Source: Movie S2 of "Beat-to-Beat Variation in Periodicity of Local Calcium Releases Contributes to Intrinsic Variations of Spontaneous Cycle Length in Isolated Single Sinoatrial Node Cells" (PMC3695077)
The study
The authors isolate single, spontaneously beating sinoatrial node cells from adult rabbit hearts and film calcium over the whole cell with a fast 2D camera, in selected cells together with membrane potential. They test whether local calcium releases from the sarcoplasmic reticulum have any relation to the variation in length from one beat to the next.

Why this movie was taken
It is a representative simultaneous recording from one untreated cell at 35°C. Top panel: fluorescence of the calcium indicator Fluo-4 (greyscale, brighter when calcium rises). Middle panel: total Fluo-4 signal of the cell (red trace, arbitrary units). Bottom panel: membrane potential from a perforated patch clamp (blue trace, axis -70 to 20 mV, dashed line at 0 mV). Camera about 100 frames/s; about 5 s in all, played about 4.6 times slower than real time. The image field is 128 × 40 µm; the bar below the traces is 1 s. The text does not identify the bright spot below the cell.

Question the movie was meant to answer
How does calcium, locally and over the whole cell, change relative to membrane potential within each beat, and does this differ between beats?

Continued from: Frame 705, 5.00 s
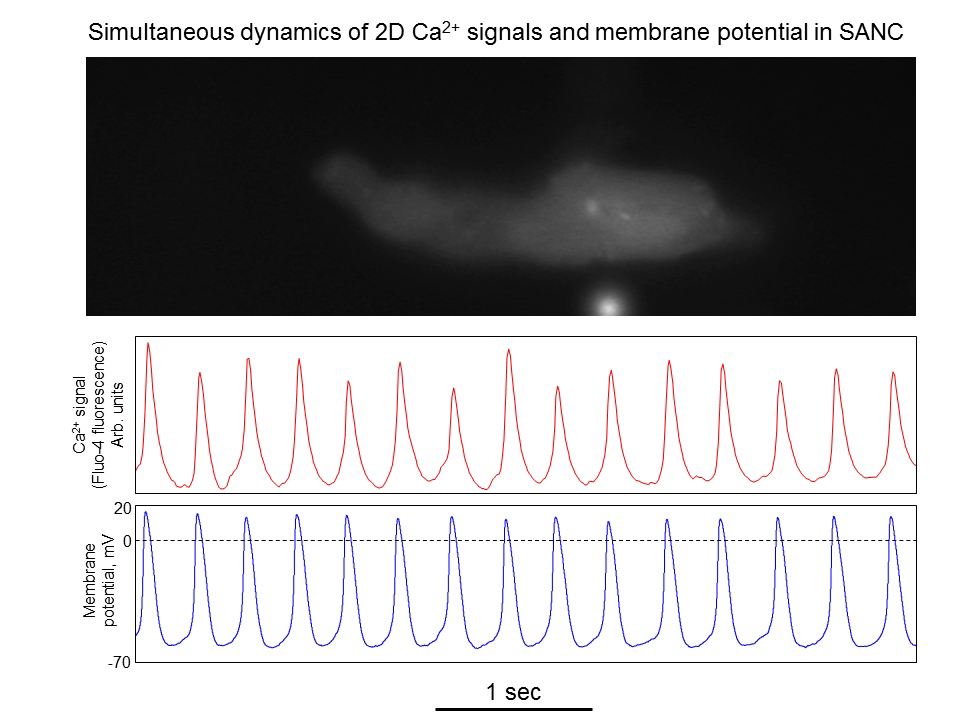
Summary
A sinoatrial node cell paces itself: slow diastolic depolarization triggers an action potential. From other work, L-type calcium entry then opens ryanodine receptors; SERCA and the exchanger clear the calcium, and exchanger current from local releases can support the next depolarization (PMC5612473).

The image is a held, dark picture until about 0.44 s and then brightens; the cell fires fifteen beats (0.75–5.00 s). Intervals are read against the 1 s bar, because label times run about 15% short. Each upstroke rose to +11 to +17 mV, and Fluo-4 peaked about 10–20 ms later, rising by about 40% in every region within the camera's timing, without a visible wave.

Before each beat with a recorded diastole, Fluo-4 first rises locally, mostly over 10–60 µm² and by 15–35%, while the membrane lies between about -60 and -52 mV. The largest release filled the tapering end before the third beat (1.35 s). From the fifth to tenth beats (1.89–3.59 s), transients alternated small and large. The eleventh broke this pattern after the longest cycle, 0.37–0.38 s (3.79 s). The last three cycles settled near 0.36–0.37 s.

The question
The movie answers this largely. Over the whole cell, calcium is usually still falling when diastolic depolarization begins, turns up later in diastole, and rises steeply with the upstroke (1.61, 3.03 and 5.00 s).

Locally, calcium rises first in small patches that appear about 0.20–0.29 s after the previous voltage peak, then merge into the cell-wide transient. This fits the local releases of about 5 µm, starting on average 0.30 s into a 0.37 s cycle, reported in other rabbit cells (PMC5612473). Their place, size and onset differ between beats: the tapering end (1.35 s), the shoulder of the thicker part (2.09 s), the stretch between them (2.71 and 4.30 s).

Longer cycles tend to have a later first release (correlation about 0.4–0.5 over 14 cycles), but this could be chance. The second cycle, among the shortest (0.31–0.32 s), had an early release and the longest a late one, yet the thirteenth beat came late after early releases (4.30 s). One recording cannot tell whether release sets the beat or follows slow depolarization.

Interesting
1. The shoulder of the thicker part releases in about ten of fourteen diastoles. It may hold a dense or quickly recovering group of ryanodine receptors. I am confident that it recurs, not why. Confocal imaging followed by receptor staining of the same cell would test this.

2. Transients alternate over six beats without matching voltage peaks, suggesting incomplete store refilling or ryanodine receptor recovery. The alternation is clear, but brief enough to be chance; the mechanism is a guess. Many long recordings, with caffeine pulses or a store calcium sensor after small and large beats, could separate these.

3. The cell slows: the first five cycles last about 0.31–0.33 s, the last five about 0.34–0.38 s. The total Fluo-4 baseline drifts up, but the cell's own resting signal does not, and the spot outside brightens, so calcium build-up is unlikely. Light, dye buffering, the patch or ordinary wandering could slow it. I am confident of the slowing, not the cause. Longer recordings with varied light and dye would test this.

